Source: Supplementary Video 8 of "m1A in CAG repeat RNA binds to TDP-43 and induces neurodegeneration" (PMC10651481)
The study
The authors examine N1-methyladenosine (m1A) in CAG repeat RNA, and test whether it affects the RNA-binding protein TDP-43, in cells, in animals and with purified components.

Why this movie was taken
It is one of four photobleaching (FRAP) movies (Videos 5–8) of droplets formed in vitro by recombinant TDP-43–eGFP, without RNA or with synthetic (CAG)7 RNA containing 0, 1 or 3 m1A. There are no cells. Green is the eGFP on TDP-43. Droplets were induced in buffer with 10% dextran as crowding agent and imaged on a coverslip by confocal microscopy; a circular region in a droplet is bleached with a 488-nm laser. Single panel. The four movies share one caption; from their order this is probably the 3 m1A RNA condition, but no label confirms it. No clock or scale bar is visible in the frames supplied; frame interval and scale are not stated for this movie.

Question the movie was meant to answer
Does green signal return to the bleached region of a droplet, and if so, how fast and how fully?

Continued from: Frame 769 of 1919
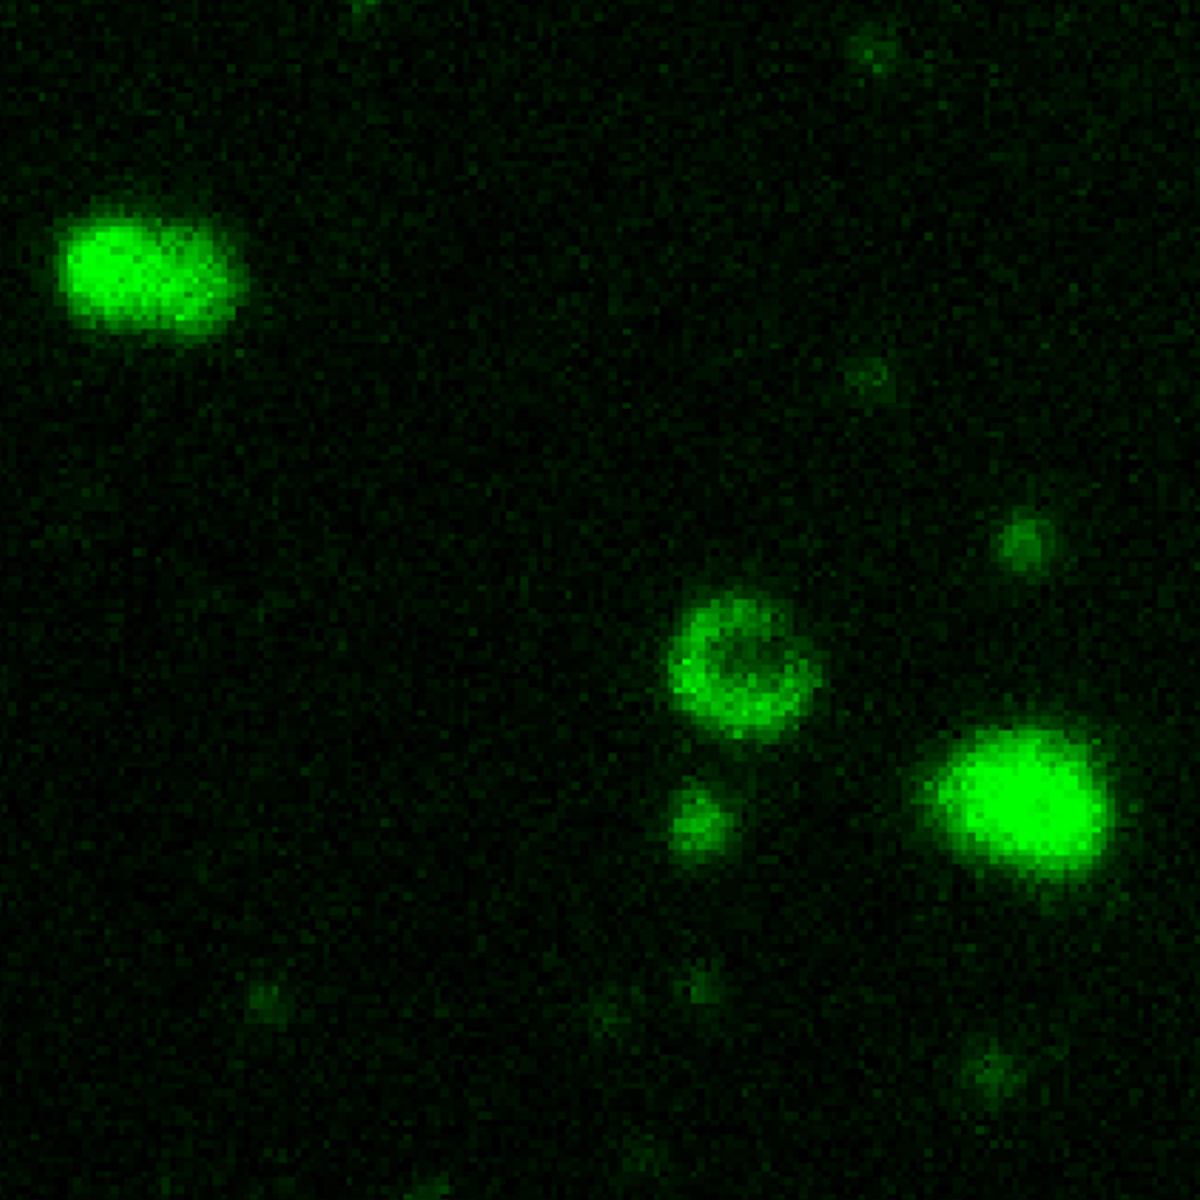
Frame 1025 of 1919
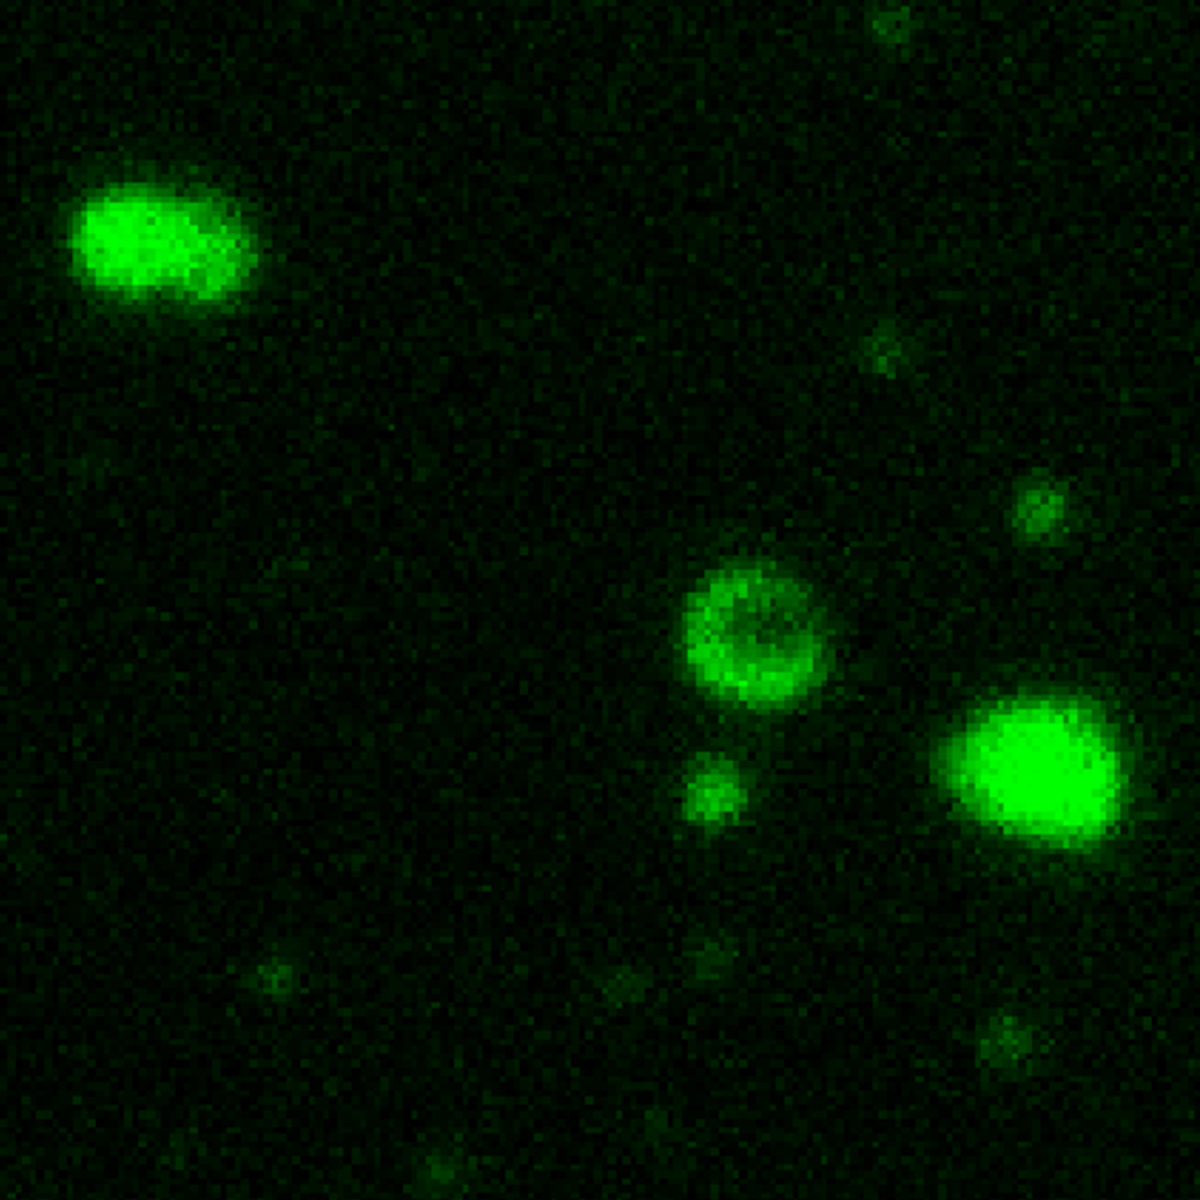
TDP-43 in the central droplet is at most creeping back into the dark core, which persists just past halfway through the movie. The core is about a tenth brighter than at the start of the interval, but the small unbleached droplets beside it have brightened by nearly as much. Against the thick side of the rim the core has gone only from about 33% to 36%, close to the noise. The weak side of the rim has recovered from its faintest point but is no brighter than earlier in the movie. The side-to-side asymmetry survives, so the droplet is far from remixed.

Imaging bleaching cannot be reversed within an immobile droplet, so the shared brightening suggests that focus, or a slow change in detected light, caused much of the earlier dimming. The same change accounts for most of the core's apparent filling. A small mobile fraction of TDP-43, with long-lived contacts holding the rest, would still fit. A vacuole is not excluded.

The two-lobed droplet has not rounded up, consistent with slow internal flow or pinning to the glass.

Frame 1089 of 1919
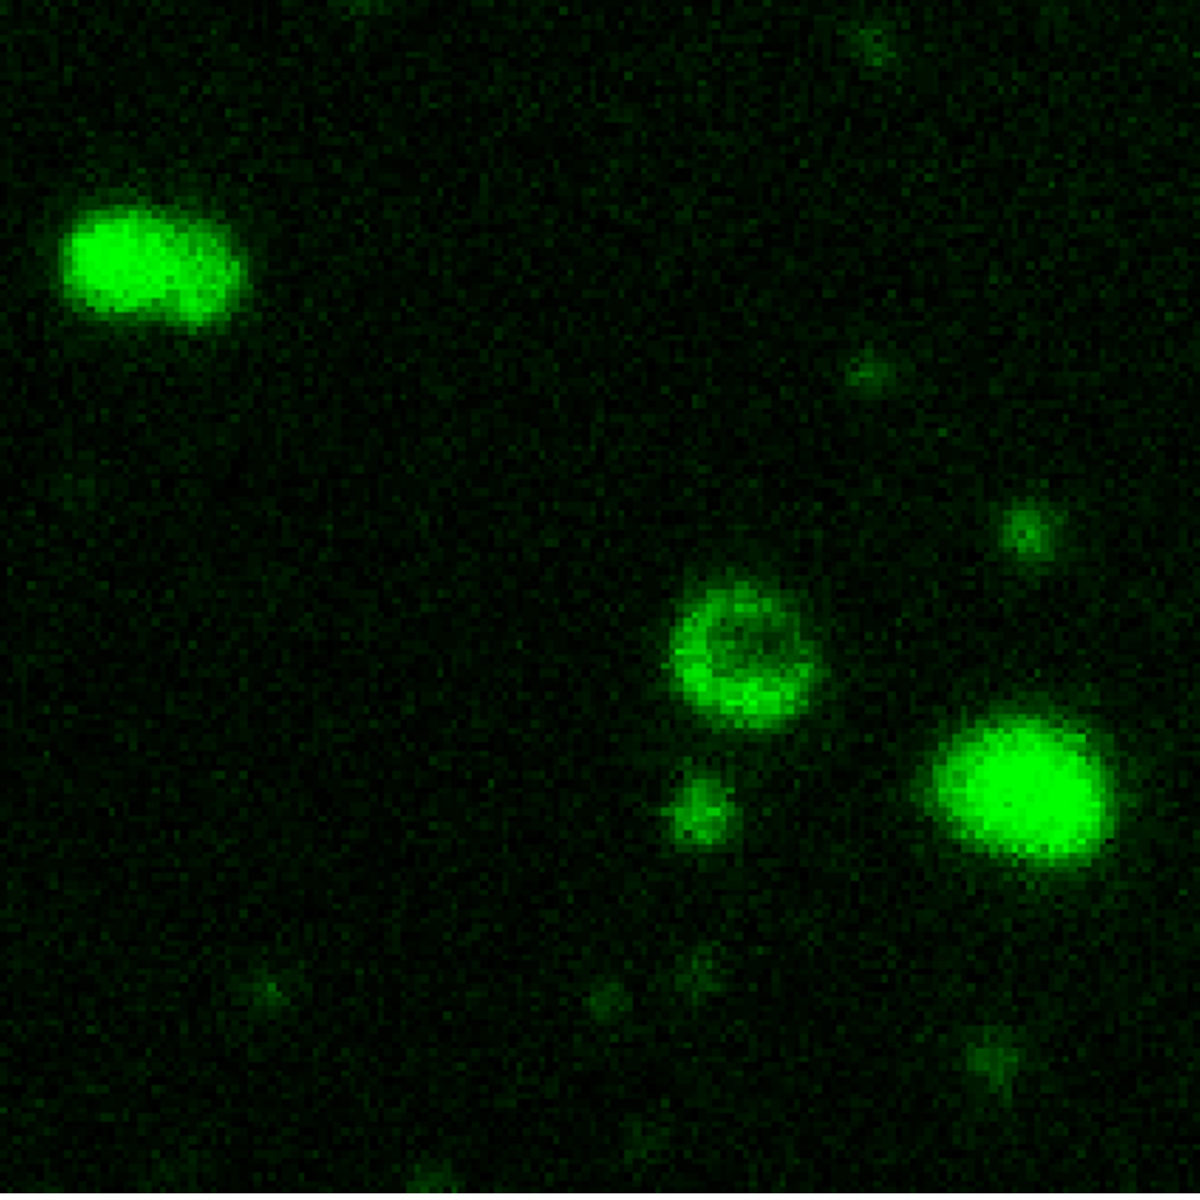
TDP-43 in the central droplet did not visibly remix further over this interval. The dark core is as broad and as dim as before, at about a third of the brightness of the thick side of the rim, and still opens toward the same weak side. The core remains clearly brighter than the surrounding dilute phase. That could be a few mobile or incompletely bleached molecules, but also light from droplet material above and below the focal plane.

With about 57% of the movie gone, a slow or small mobile fraction, with most TDP-43 held by long-lived contacts, remains the simplest reading if this is a bleached spot. The small unbleached droplets hold steady over the same interval, so general fading does not explain the lack of refilling. The large neighbour is too bright in the image to serve as that check.

The two-lobed droplet keeps its dimmer lobe, showing no further rounding. All droplets moved together, which is drift.

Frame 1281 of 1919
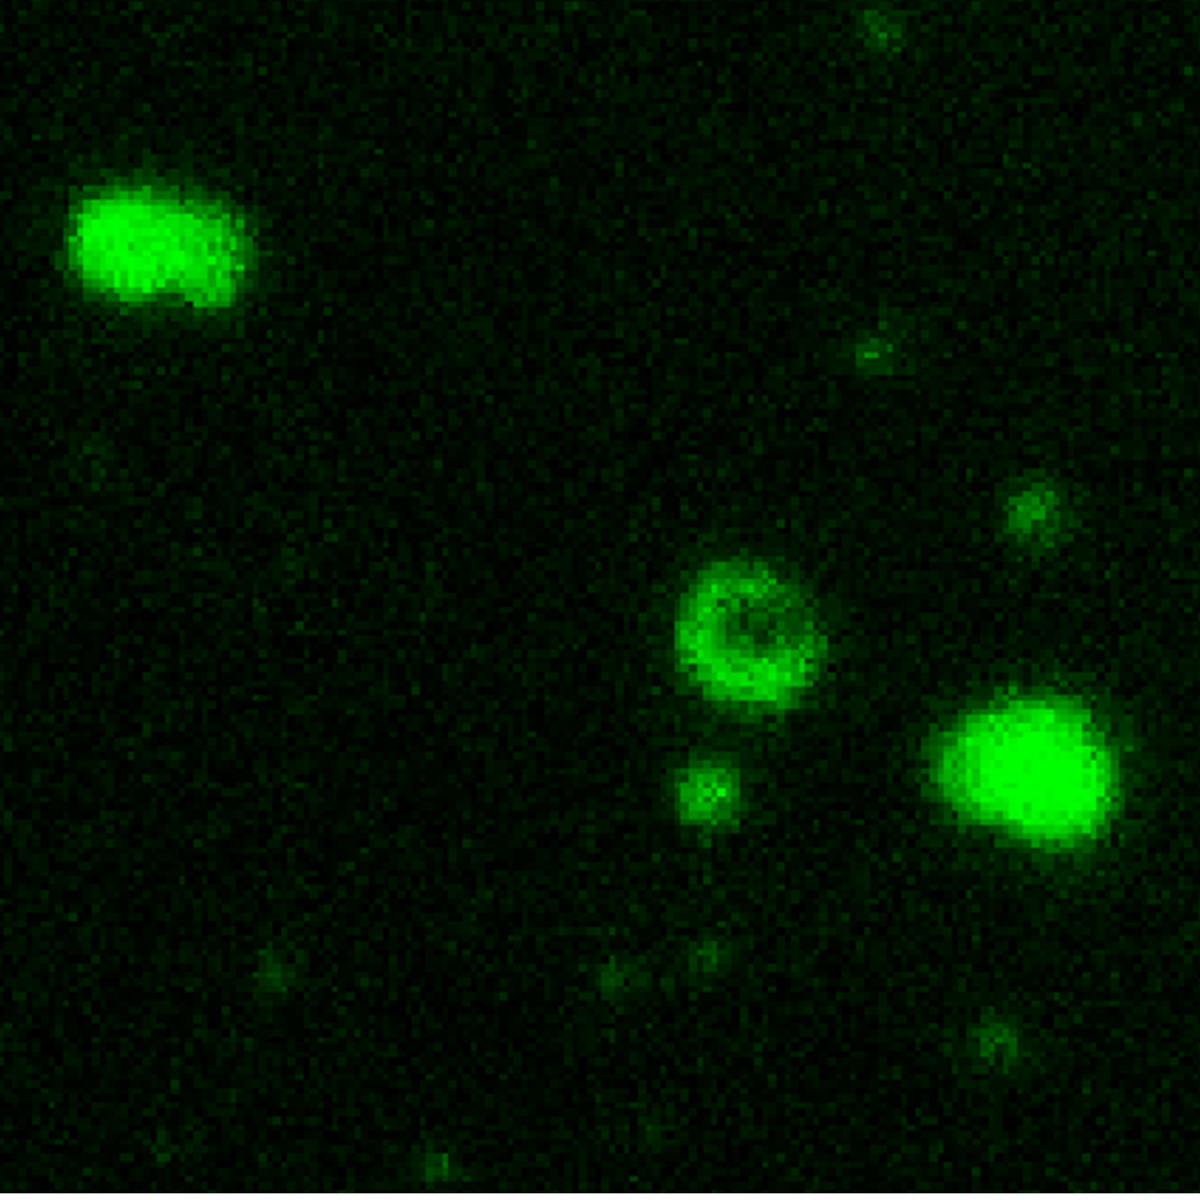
TDP-43 in the central droplet still has not remixed two-thirds of the way through the movie, so most of it is probably held by long-lived contacts if this is a bleached spot. At first the core stays broad and dark, grading into the weak side of the rim. In the later part of the interval that side brightens and the core looks smaller and more enclosed. A few unbleached molecules moving in from the thick side could do this, but the core itself has reached only about 37% of the brightness of the thick side, against 34% at the start, which is close to the noise, and a similar closure earlier did not last. I would not count it as recovery yet.

The gradual fade from core to weak edge fits a bleached patch overlapping the droplet's side slightly better than a vacuole, whose boundary with the protein-rich phase should be sharp, although blur at this resolution weakens that argument.

The two-lobed droplet remains elongated, so it shows no clear further rounding from surface tension, because its interior is stiff or the glass pins it.

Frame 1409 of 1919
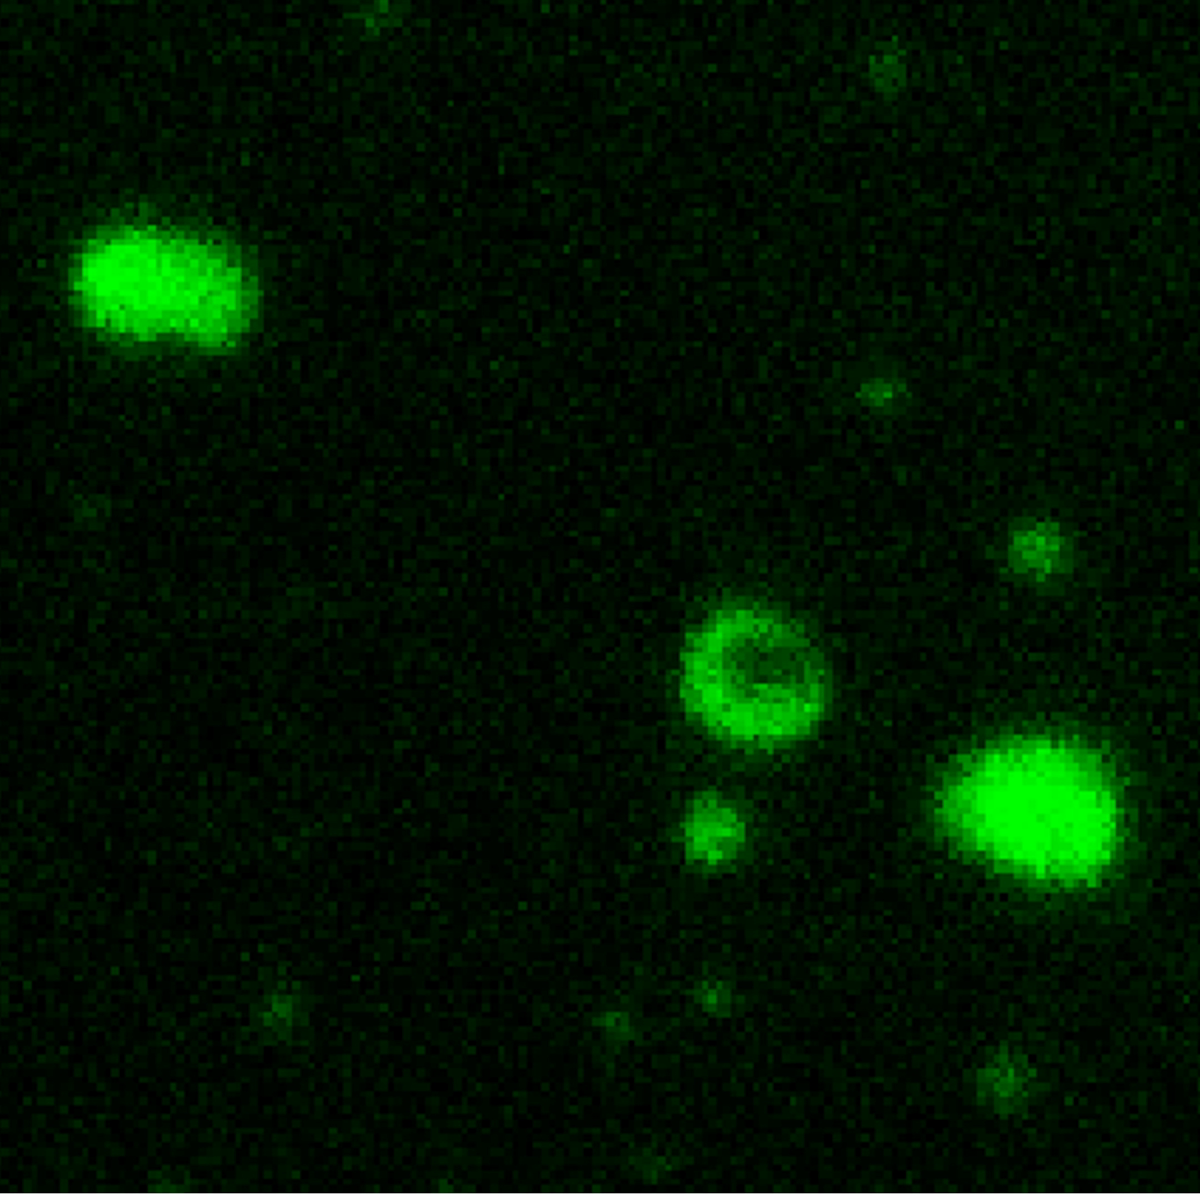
TDP-43 in the central droplet still holds its uneven pattern with almost three-quarters of the movie gone, so unbleached molecules have not remixed across it. The core is again elongated and open toward the weak side of the rim, so the smaller, enclosed core of the last interval was not the start of lasting recovery. Each exposure is held for 64 video frames, so this interval adds only two new images and the whole movie contains 30; a change that lasts many frames may be a single time point.

The core looks evenly dim and brighter than the dilute phase, but it has not filled. It is about a tenth dimmer than at the start of the interval, while small unbleached droplets became brighter. Its remaining signal is probably incompletely bleached protein or out-of-focus light, with at most a small mobile fraction. If this is a bleached spot, long-lived contacts probably hold most of the protein.

The two-lobed droplet's elongated outline is unchanged, so there is no convincing relaxation.

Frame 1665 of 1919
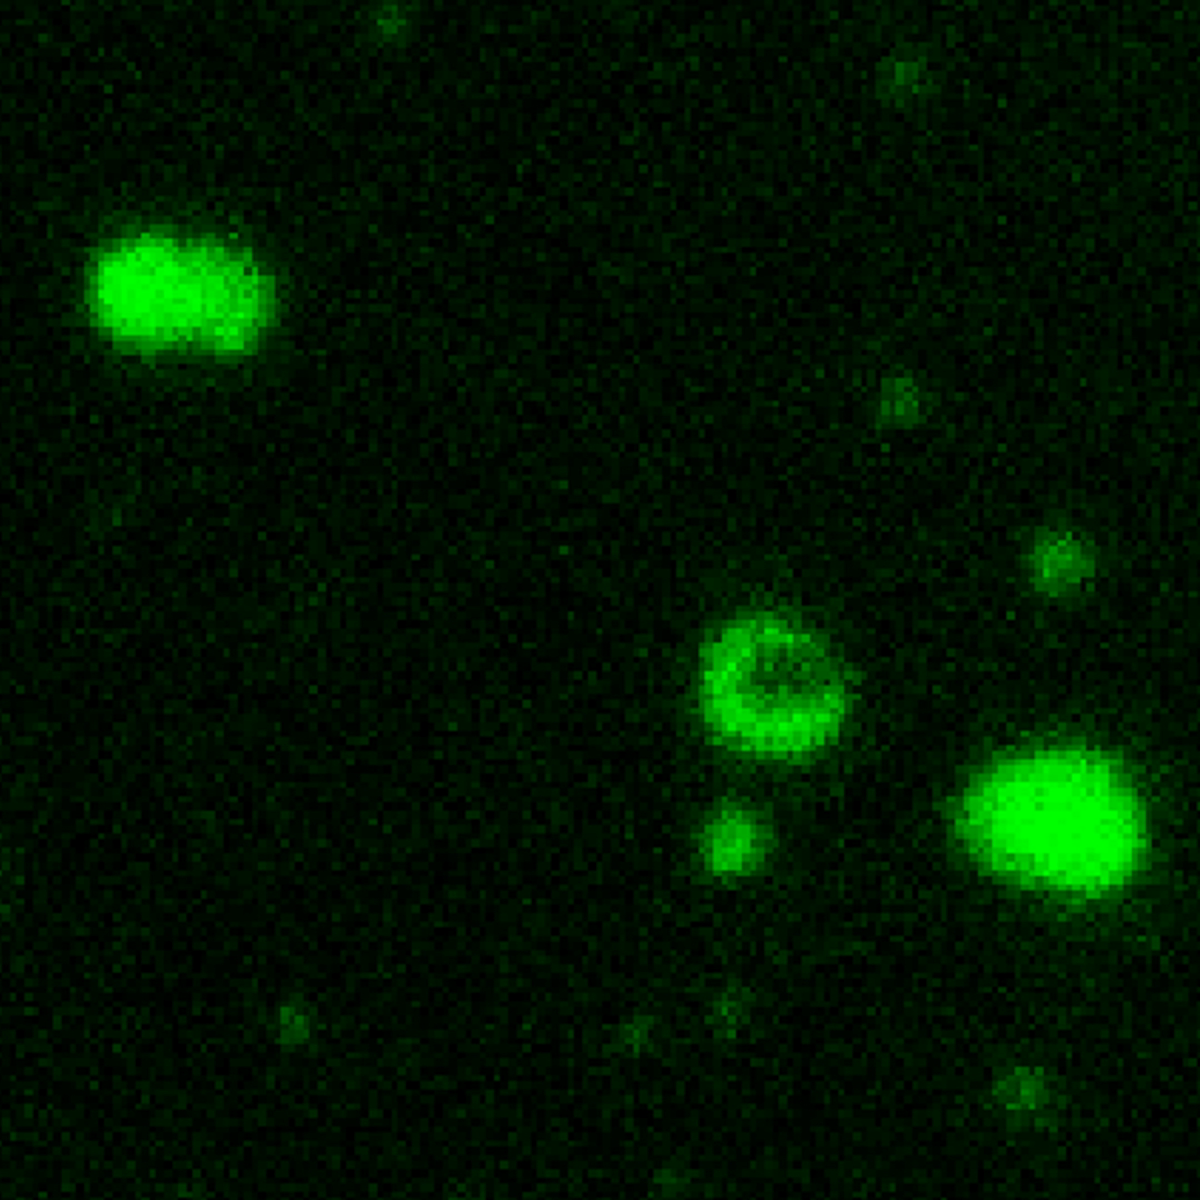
TDP-43 in the central droplet remains unmixed at about 87% of the movie, but the core has begun to gain signal: it is about a fifth brighter than at the start of the interval, while the small unbleached droplets nearby, the dimmer lobe of the two-lobed droplet and the rim's thick side changed by only a few percent. The core has risen from about 33% to 39% of the brightness of that thick side. A small mobile fraction of unbleached TDP-43 moving in would explain this, although the step is only two to three times the noise of one image and the core is still off-centre, grading into the weak side of the rim.

Unbleached molecules in the thick side need to cross only part of one droplet's width to refill the core, so distance is unlikely to be what limits recovery. If this is a bleached spot, long-lived TDP-43–TDP-43 or TDP-43–RNA contacts probably are, although without a frame interval this gives no rate. A protein-poor vacuole fits a core that gains signal less well.

The two-lobed droplet still has its notch and has not relaxed. The small droplet beside the central one has neither fused with it nor visibly shrunk, so there is no sign of coarsening either.

